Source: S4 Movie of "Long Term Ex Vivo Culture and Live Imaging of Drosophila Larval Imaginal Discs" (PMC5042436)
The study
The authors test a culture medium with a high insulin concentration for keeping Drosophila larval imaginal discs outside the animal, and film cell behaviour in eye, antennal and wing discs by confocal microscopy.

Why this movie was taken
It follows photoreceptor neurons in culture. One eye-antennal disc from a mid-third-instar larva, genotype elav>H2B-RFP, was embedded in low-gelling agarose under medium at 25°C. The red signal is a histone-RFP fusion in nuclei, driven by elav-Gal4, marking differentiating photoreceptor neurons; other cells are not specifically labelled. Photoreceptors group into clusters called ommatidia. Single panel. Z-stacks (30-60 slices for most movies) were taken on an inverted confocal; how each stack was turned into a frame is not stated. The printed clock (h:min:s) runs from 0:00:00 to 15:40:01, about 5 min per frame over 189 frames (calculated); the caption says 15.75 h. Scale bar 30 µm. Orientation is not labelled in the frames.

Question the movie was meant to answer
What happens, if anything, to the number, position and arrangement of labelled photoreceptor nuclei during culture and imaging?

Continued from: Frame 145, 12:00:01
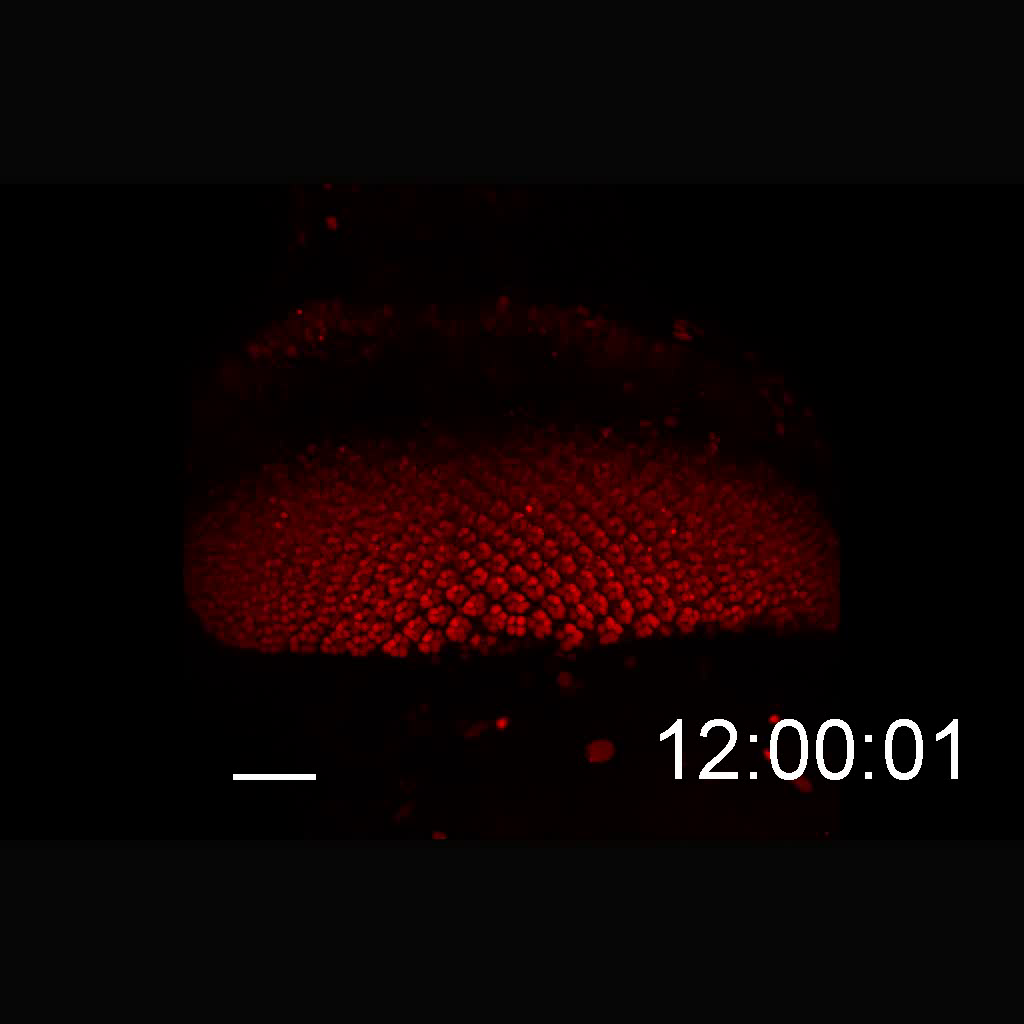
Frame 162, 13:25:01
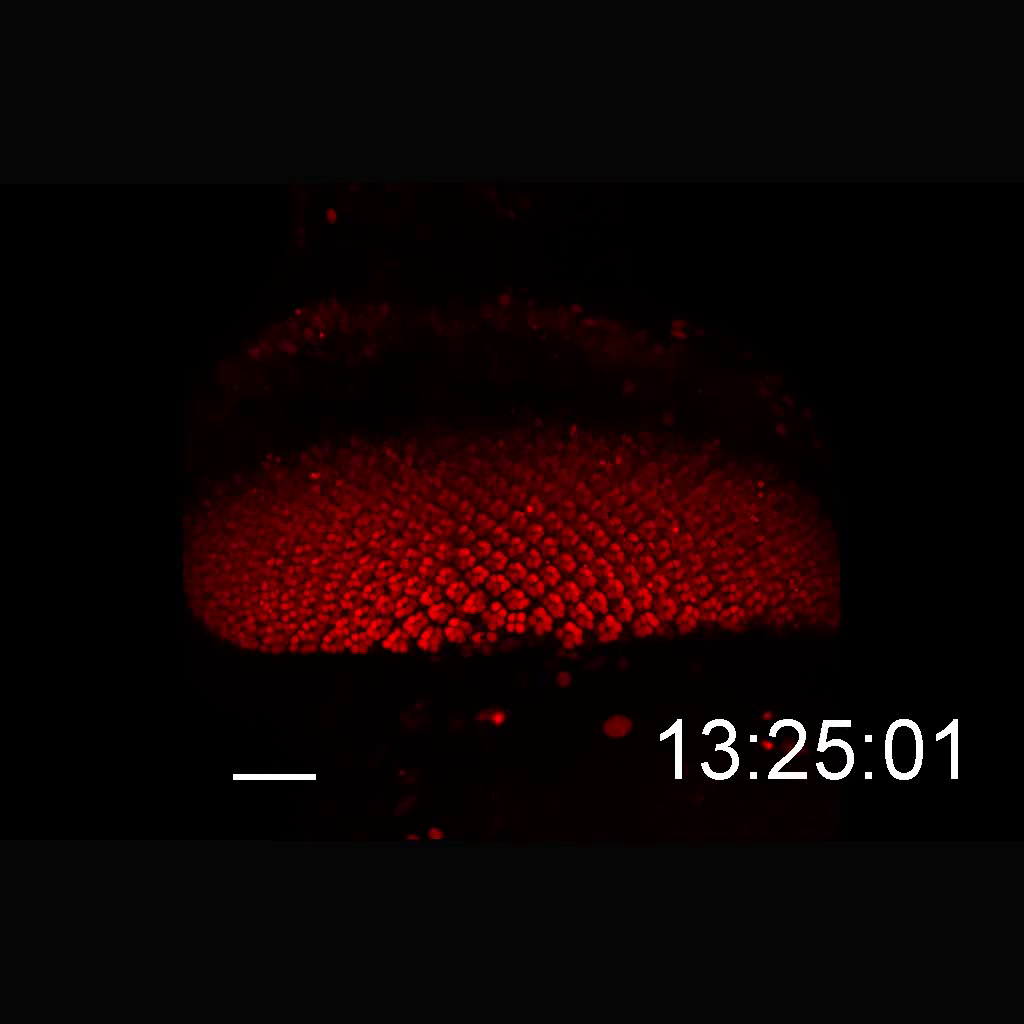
The retina keeps its older neurons in place while its young edge probably goes on differentiating. Posterior rosettes hold their neighbours and shift by 1.5 µm or less, while faint nuclei reach at most a few micrometres farther anterior, which is compatible with part of a row but too little to prove one. The whole retina brightens after about 12:40, but only back to its level before the dimming that began near 11:15. A compact body behind the disc dims and recovers with it, so this is an imaging change and says nothing about H2B-RFP build-up.

Several cells along the front probably divide. Near one lateral end, a condensed spot gives way within 15 minutes to two spots about 4 µm apart, straddling its position, and between 13:00 and 13:10 two other bar-like bodies elsewhere on the front are likewise replaced by pairs. Repeated sequences of this kind support ongoing division.

Beyond the posterior margin, the large nucleus that had been travelling parallel to the disc turns back toward it, covering about 11 µm and speeding up after 12:40. Its changing heading and pace fit a steering migrant, possibly a glial cell. The nearest nucleus still stays put.

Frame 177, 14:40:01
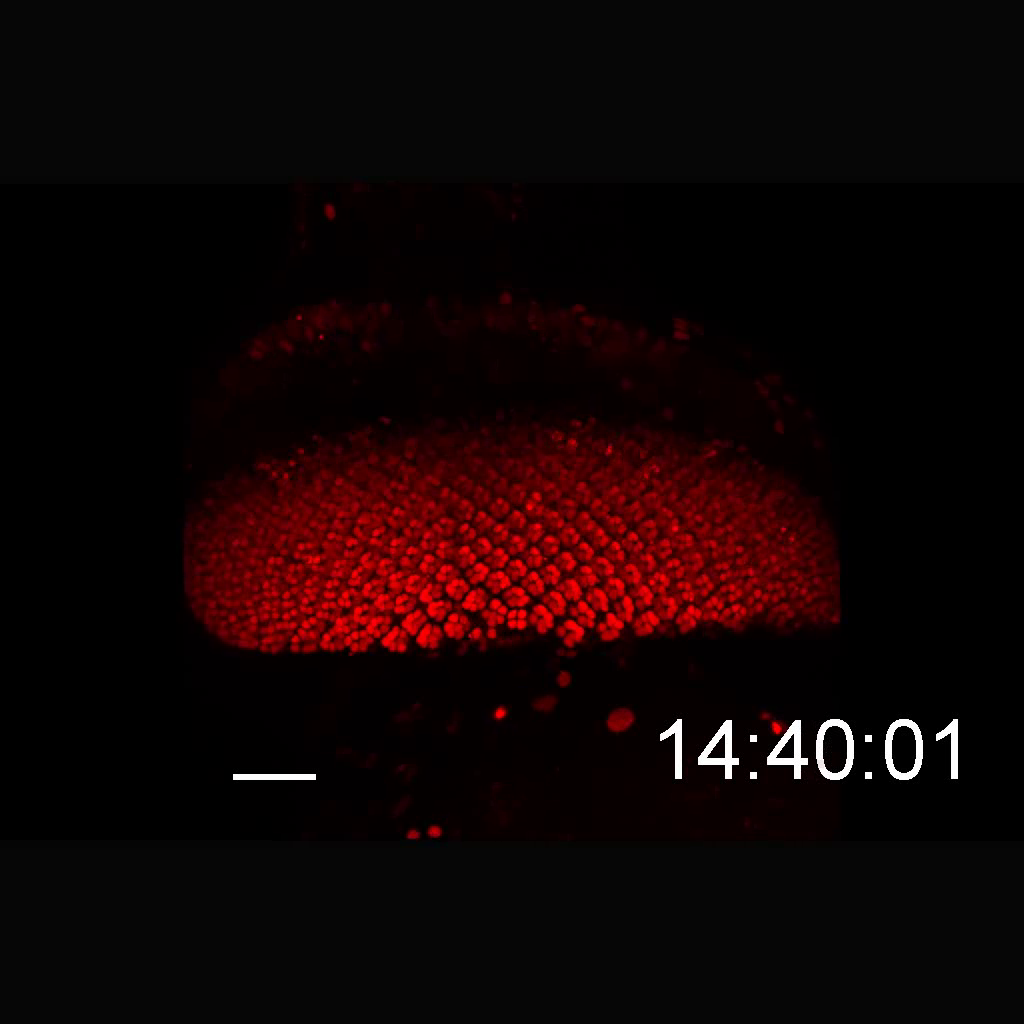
The retina keeps its older ommatidia in place while its younger ones probably go on maturing. Posterior rosettes hold their neighbours and visible nuclei, and the central ones shift about 1–1.5 µm anteriorly. Younger and flank clusters look brighter and better resolved, now beyond their level before the dimming, as expected if H2B-RFP is building up in later-recruited photoreceptors. Faint nuclei reach a few micrometres farther anterior, again compatible with part of a row but within what focus or tilt could produce. Cells along the front probably keep dividing: condensed spots flare in small groups, and near 14:00 and again at 14:40 a compact or bar-like body is replaced within five minutes by two spots 4–5 µm apart.

Beyond the posterior margin, an elongated nucleus overtakes the compact body beside it around 13:50 and continues roughly 20 µm, mostly along the margin, while the compact body moves only about 2 µm. The two are therefore probably separate. The large nucleus slows to about 2 µm and the nearest stays put, so these probable migrants, possibly glia, pause and move independently.

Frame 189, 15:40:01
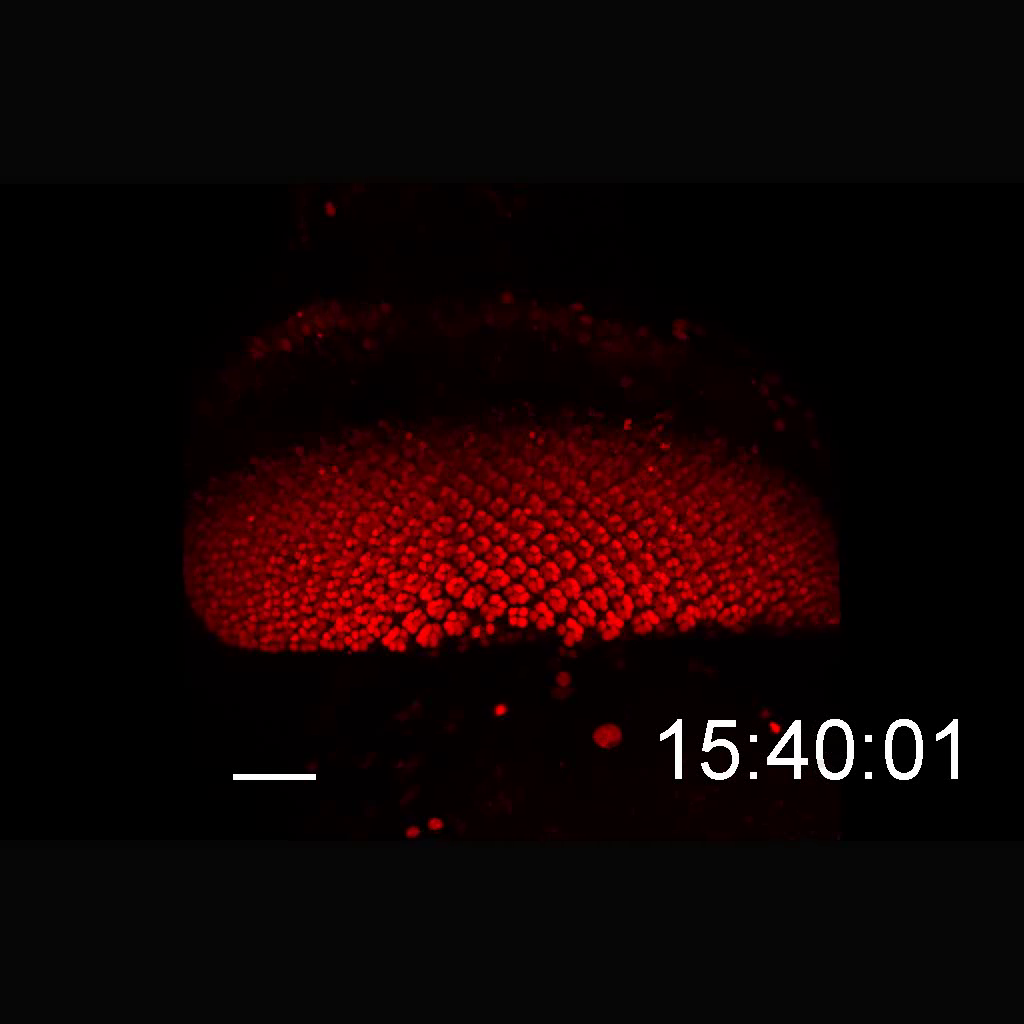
The disc ends 15 h 40 min in culture with its older retina intact and its young edge probably still differentiating. Posterior rosettes keep their neighbours and visible nuclei, and a four-nucleus cluster at the margin stays put. Faint nuclei reach at most about 2 µm farther anterior in this hour. Division near the front probably continues: around 15:25 and again at 15:35 a compact or elongated body is replaced by a close pair of spots. The earlier gains suggest several rows' worth of recruitment and reporter build-up in culture, although no row was ever countable and tilt remains possible.

Beyond the posterior margin, the large nucleus reverses, rounding up and moving about 7 µm, partly away from the disc. The elongated nucleus closes on the stationary one and dims, probably by changing depth. Another elongated nucleus, probably the one that entered after 10:30 and then advanced slowly, suddenly speeds up, covering roughly 25 µm toward the disc and inward from about 15:00. These opposed paths and bursts of speed again favour individually steering migrants, possibly glia, and weaken any idea of obligatory inward traffic.

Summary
Behind the morphogenetic furrow, cells are recruited one after another into ommatidia, so the developing eye holds a series of neuronal ages. At 0:00 the oldest labelled clusters already formed posterior rosettes, grading anteriorly into faint nuclei. Over 15 h 40 min most rosettes kept their neighbours, while recognisable clusters appeared progressively farther anterior, fastest between 6:00 and 10:00. Clusters near the original front brightened about two- to fivefold while the oldest rosettes gained at most about half, so recruitment, maturation and H2B-RFP accumulation explain the change better than a uniform change in signal.

Small shifts added up. Central posterior rosettes moved anteriorly by roughly 7–9 µm, those on one flank slipped back 3–6 µm and inward, mostly in the first four hours, and the central margin changed from bulging to slightly indented. The faint front moved 25–30 µm while tissue just behind it moved only about 2–5 µm, so the labelled field truly widened there by perhaps 20–25 µm, though flattening or tilt could contribute. A retina-wide dimming around 11:15–12:40 was shared by a cell behind the disc, so it reflects imaging. Condensed nuclei near the front repeatedly gave way to close pairs, from 2:10 to 15:35, resembling divisions. Behind the retina, labelled cells moved independently, turning, pausing and reversing.

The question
The movie answers partly. Arrangement is clearest: diagonal rows and multi-nucleus rosettes persist from 0:00 to 15:40, although loose nuclei at the central posterior margin never form a clear rosette. Position changes modestly and unevenly, as the central and flank rosettes show. The number of visible labelled nuclei almost certainly rises: 6:00, 9:55 and 13:25 show the field deepening beyond what rosette drift explains, and middle-aged and flank clusters resolving. Rows near the young edge lie about 4.7 µm apart, so the widening is worth four or five rows, against about eight at the usual in vivo pace. A different disc, filmed with labelled myosin in the same study, moved its furrow roughly 25 µm in 14.5 h, so continued recruitment is plausible here. Whether these are newly specified neurons or cells already specified that only became detectable is unresolved, because reporter lag, focus and tilt confound it. No row was followed from birth, so the furrow's rate cannot be measured.

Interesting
1. Cells behind the disc steer individually; one large nucleus approached, ran along the margin, then partly retreated (6:00–15:40). They could be glia exploring near the optic stalk, or haemocytes. The largest measure 8–9 µm, wider than most Repo-labelled glial nuclei in the companion film (about 5 µm) but smaller than its biggest, the carpet glia (about 13 µm), so size does not settle it. I am confident of the movement, not the identity. Repo and haemocyte markers with membrane labelling would test it.

2. Labelled nuclei near the front apparently divide, although photoreceptors are postmitotic. Second-mitotic-wave cells may express elav-Gal4 weakly or early. Fairly sure, since bar-to-pair sequences recur (2:10, 10:00, 13:05, 13:20, 14:40); dying cells could explain some spots. Phospho-histone H3 and cleaved caspase staining, with Elav antibody and lineage tracing, would separate these.

3. Discrete labelled nuclei become visible along the far anterior rim, diffuse at 0:00, first distinct at one lateral end by about 6:00, clear by 9:55 and still there at 15:40. The rim brightens while the unlabelled region between it and the retina stays flat, so gain alone cannot explain it. They could be peripodial or margin cells activating the driver, as elav is widely transcribed but repressed through its 3′ UTR, which a common elav-Gal4 construct lacks (PMC7583314), or tissue coming into focus. Low confidence. Comparing Elav protein and reporter in fresh and cultured discs, using full z-stacks, would test this.

